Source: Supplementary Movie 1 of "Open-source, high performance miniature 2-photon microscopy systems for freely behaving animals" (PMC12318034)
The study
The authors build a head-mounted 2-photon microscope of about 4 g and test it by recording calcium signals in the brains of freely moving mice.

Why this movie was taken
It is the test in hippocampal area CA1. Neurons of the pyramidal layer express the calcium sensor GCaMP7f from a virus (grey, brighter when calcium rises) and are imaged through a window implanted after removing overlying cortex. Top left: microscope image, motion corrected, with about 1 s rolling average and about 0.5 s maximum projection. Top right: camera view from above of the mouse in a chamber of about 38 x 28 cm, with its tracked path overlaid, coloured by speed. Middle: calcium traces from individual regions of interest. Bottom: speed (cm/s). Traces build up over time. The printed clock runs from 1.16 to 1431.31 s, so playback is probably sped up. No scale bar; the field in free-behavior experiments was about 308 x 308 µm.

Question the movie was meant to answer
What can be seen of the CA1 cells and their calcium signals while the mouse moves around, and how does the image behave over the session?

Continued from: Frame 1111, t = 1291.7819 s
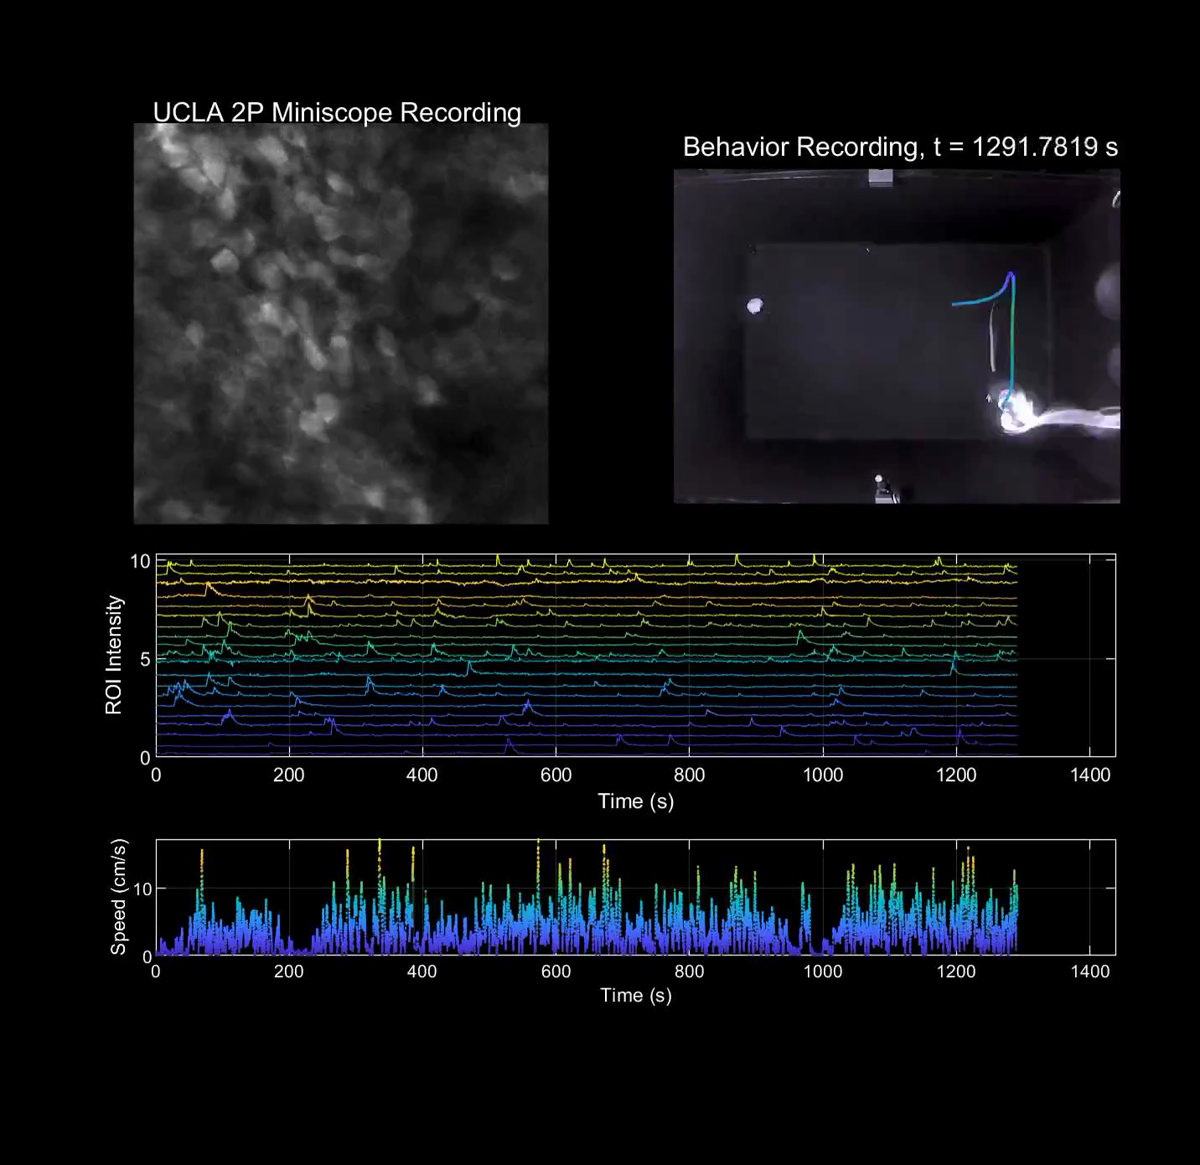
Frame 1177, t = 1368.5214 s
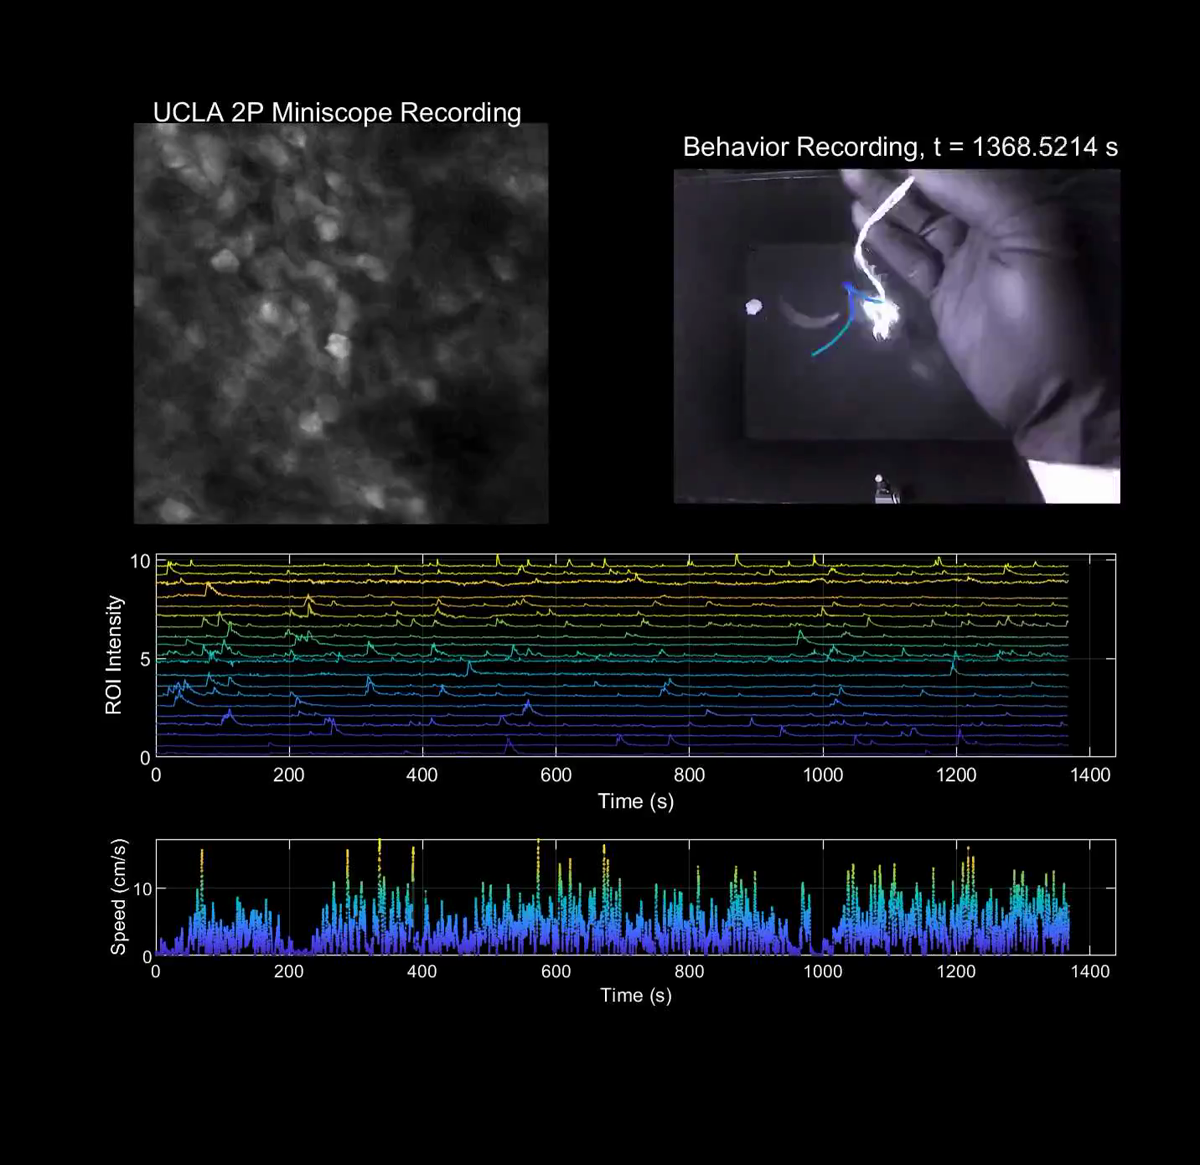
CA1 remains sparsely active while the mouse walks back and forth at moderate speed. At 1316 s, with the animal turning beside one end wall, a soma on the sparsely labelled side of the layer stands out although much of the sheet is blurred. One of the middle traces shows a small rise then and shares this soma's earlier flares, including those near 318 and 772 s, so it is probably the same cell. By 1330 s it has dimmed as the mouse returns toward mid-chamber, probably because its firing has ended.

No soma clearly dominates at 1344 or 1354 s, even though the mouse has crossed from one corner almost to the opposite end. At 1368 s, near mid-chamber just after a sharp turn, a soma near the centre of the layer becomes the brightest cell, and another plotted trace rises modestly. The soma was already brightening at 1365 s while the rest of the field briefly dimmed by about a quarter, so calcium entry, not better focus, drives most of its rise. It is the central soma that flared at 364 and 385 s, so this cell can still burst after 16 min.

Because a hand accompanies both active and quiet moments, its presence alone does not explain which cell fires.

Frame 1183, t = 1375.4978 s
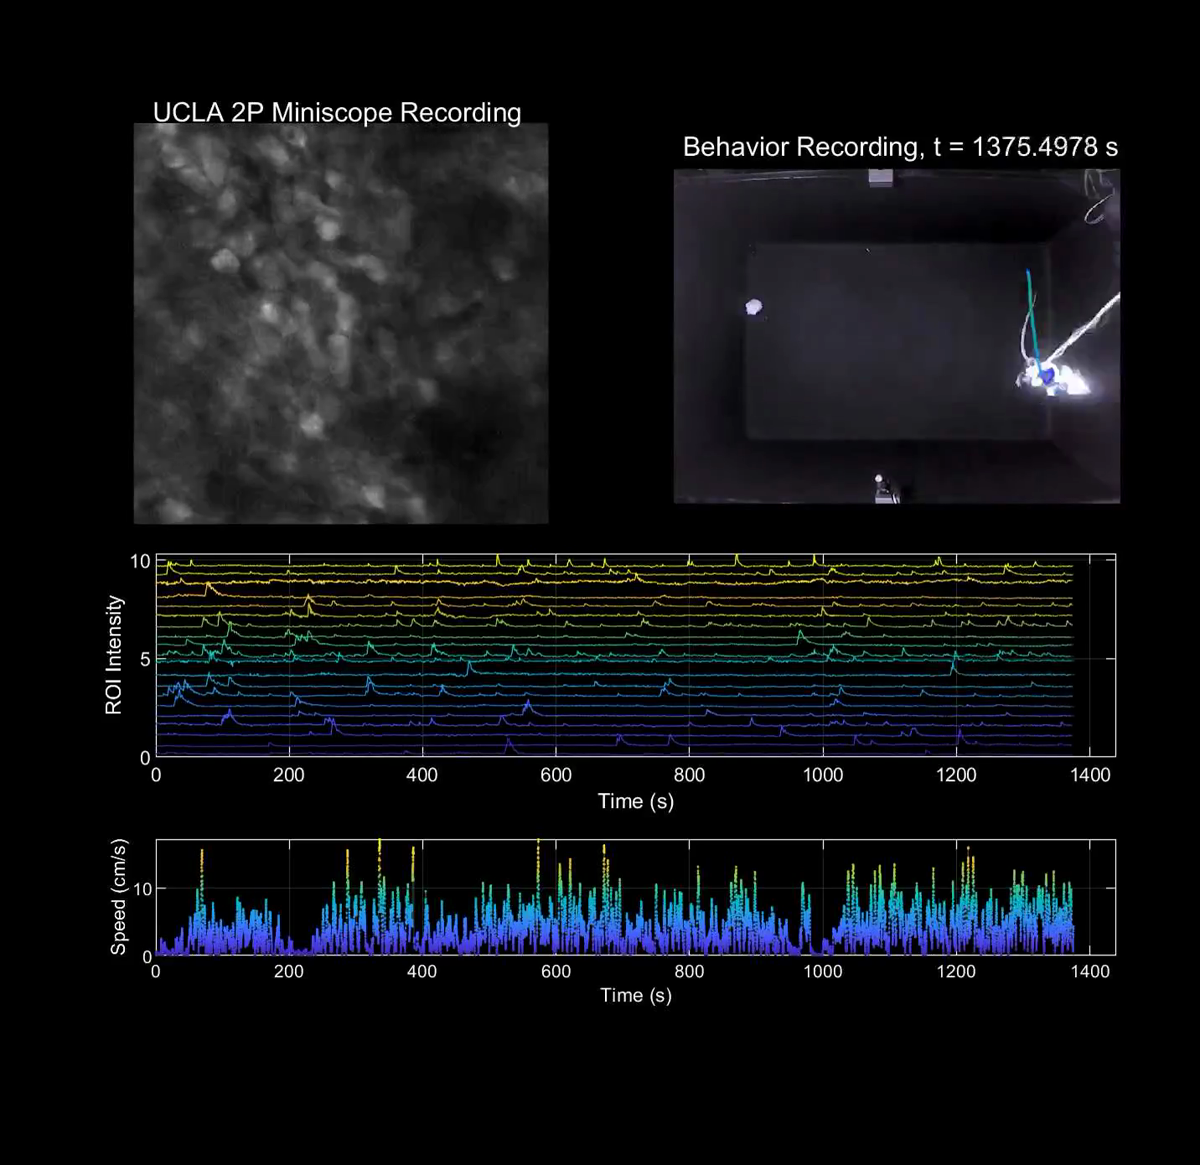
The central CA1 soma's calcium episode ends as the mouse leaves mid-chamber, and no other pyramidal cell clearly takes over. The soma has lost about half of its rise by 1372 s and nearly blends with its neighbours by 1375 s. This is fast enough for GCaMP7f to release calcium that pumps and exchangers clear once a burst stops. Several nearby somata keep nearly the same brightness and outline, so a real calcium change dominates this cell's flare.

In these seconds the mouse runs at moderate speed to an end wall, turns along it and slows. Leaving a place field would fit, but the hand has also withdrawn and the earlier sharp turn is over, so place, handling and turning cannot be separated. Apart from the small rise at 1368 s, the plotted traces stay nearly flat, and no soma flares during the run, so locomotion or nearing an end wall is not enough to drive a strong burst in these cells.

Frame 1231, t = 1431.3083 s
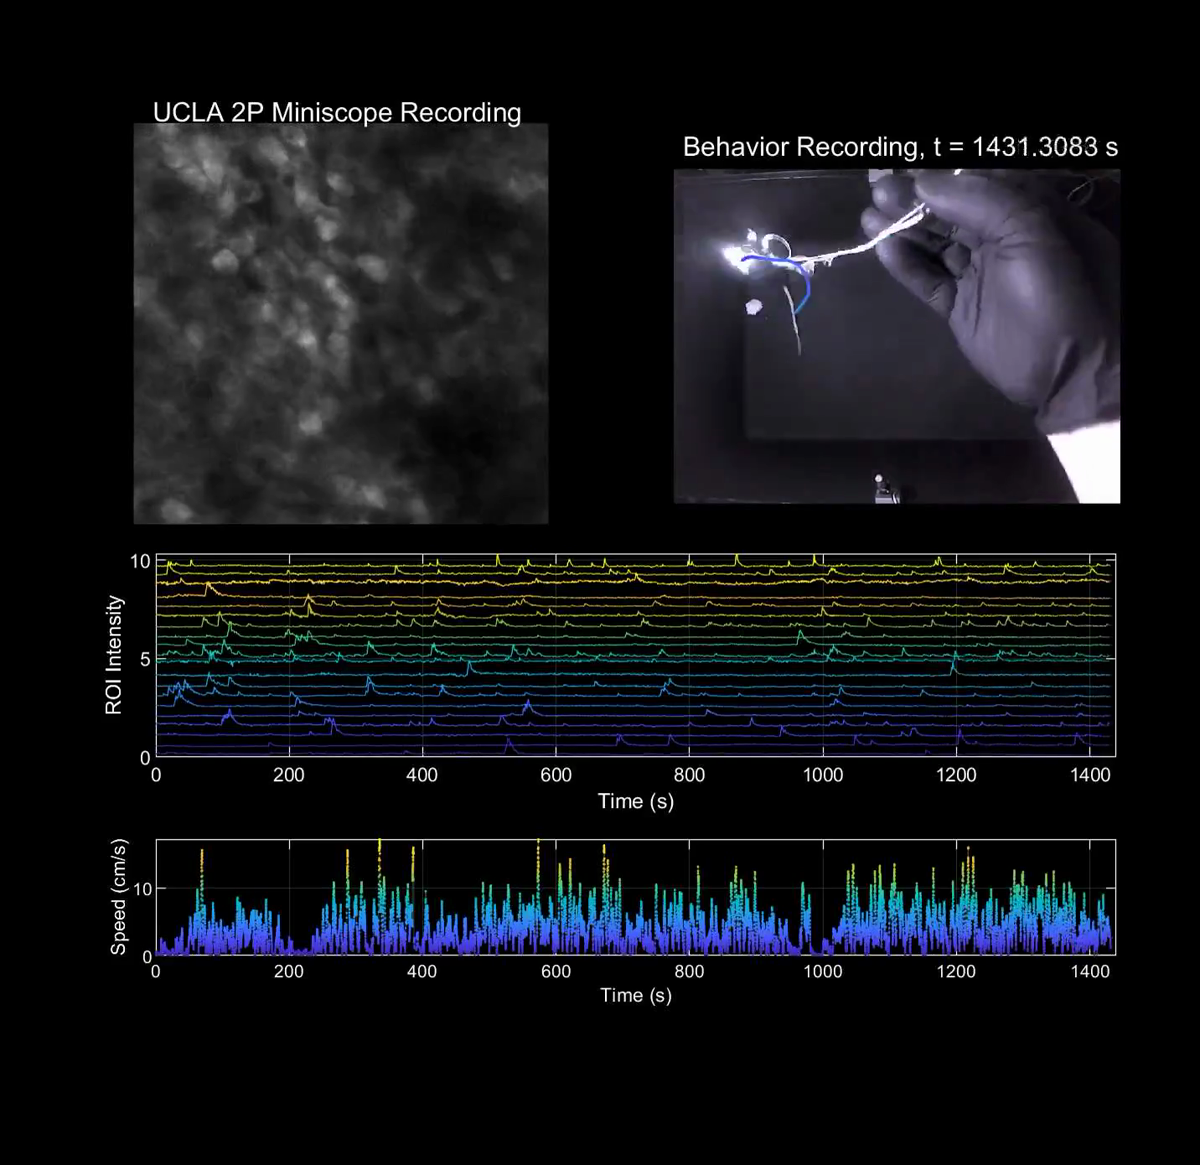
CA1 passes activity between pyramidal cells to the end. By 1379 s the soma near the same edge as the corner cluster is again by far the brightest cell; it still glows at 1393 s and is mostly dim by 1403 s, as expected when a burst stops and calcium is cleared. The trace that rose near 695, 770, 1048, 1072 and 1205 s rises again with it, so the cell keeps its capacity to burst for over 11 min. As before, the mouse has just left the same end of the chamber when the flare begins.

A soma near the opposite edge brightens near 1393 s, a central soma that also flared at 1274 s brightens at 1403 s, and another, halfway to the opposite edge, flares at 1414 s. Between 1410 and 1414 s the mouse passes within several centimetres of where it was at 1382 s, yet the first soma stays dim, which argues against a field tied to that spot alone, although the direction of approach differs. A hand holds the cable for most of this time, so it does not select the cell.

At 1431 s no soma dominates. Many of the same cell bodies remain recognisable after 24 min, though one side stays dark, so CA1 cells could be followed individually despite shifting focus.

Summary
CA1 pyramidal cells combine input from CA3 and entorhinal cortex and stay mostly near baseline. When one bursts, calcium enters and GCaMP7f brightens; pumps and exchangers then clear the calcium and the soma dims. Throughout the session, a few cells at a time flared and faded while most neighbours barely changed. Of the 20 plotted regions, 13 rose within the first 120 s. Activity did not need running: it continued while the mouse nearly stopped from 190 to 240 s, and at 315 to 325 s at least six distant somata flared together as the mouse paused in a corner. Another group brightened at 1012 to 1020 s, as a long rest ended. In between, activity passed among scattered cells, each usually losing half its signal in 4 to 8 s. One soma, matching the second-lowest trace, flared near 695, 772, 1048, 1072, 1205 and 1380 s, so it kept bursting for over 11 min. Place, path, arousal and handling could each have driven these bursts. The layer blurred and recovered repeatedly, probably as focus or tilt shifted.

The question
The movie answers it partly. It clearly shows single CA1 somata and their separate calcium episodes in a moving mouse: at 758 s two somata stand far above steady neighbours, flares can be matched to individual traces, and staggered rises continue almost to the end. Many cell bodies remain recognisable in place from 1.16 to 1431 s. Focus is less stable: the sheet is blurred at 399 s, sharper at 1173 s and blurred again at 1431 s. One side loses more than half its brightness near 450 to 495 s and recovers only partly, so quiet cells there may be missed. Repeated recovery elsewhere argues against general loss of sensor or cells. What the cells encode is not answered, because revisits are few, a hand is often present and tracking sometimes follows the glove.

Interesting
Flares start more often when the mouse is still. They begin at roughly 30 per minute across the field in the first 50 s and in the pauses near 190 to 240, 950 to 965 and 982 to 1015 s, against about 22 per minute in early walking and 11 to 14 in later walking. Sharp-wave ripples or other group firing at rest could explain this; novelty or arousal may add to the early activity, while movement blur or slow fading of the image could hide events in walking. I am fairly sure of the difference, which rests on only four pauses, and unsure of the cause. Field-potential recording, with a calcium-independent channel to check focus, would test it.

Some traces take 10 to 30 s to decay. Repeated bursting, prolonged calcium elevation or buffering by abundant sensor could explain this. I am fairly sure of the slow decays and unsure of the mechanism. A faster sensor, lower expression or simultaneous electrical recording would separate these.

Firing may depend on path or context rather than place alone. The soma seen at 1089 s had flared at 748 and 960 s with the mouse elsewhere and did not repeat at 1117 s. The repeatedly active soma flared each time the mouse was in, or heading away from, the same part of the chamber, but at different spots, and often stayed dim when the mouse was there. My confidence is low, given few passes and a mouse that spends about two thirds of its tracked time in that half. Many hand-free laps, with head direction tracked and maps compared with shuffled data, would test it.

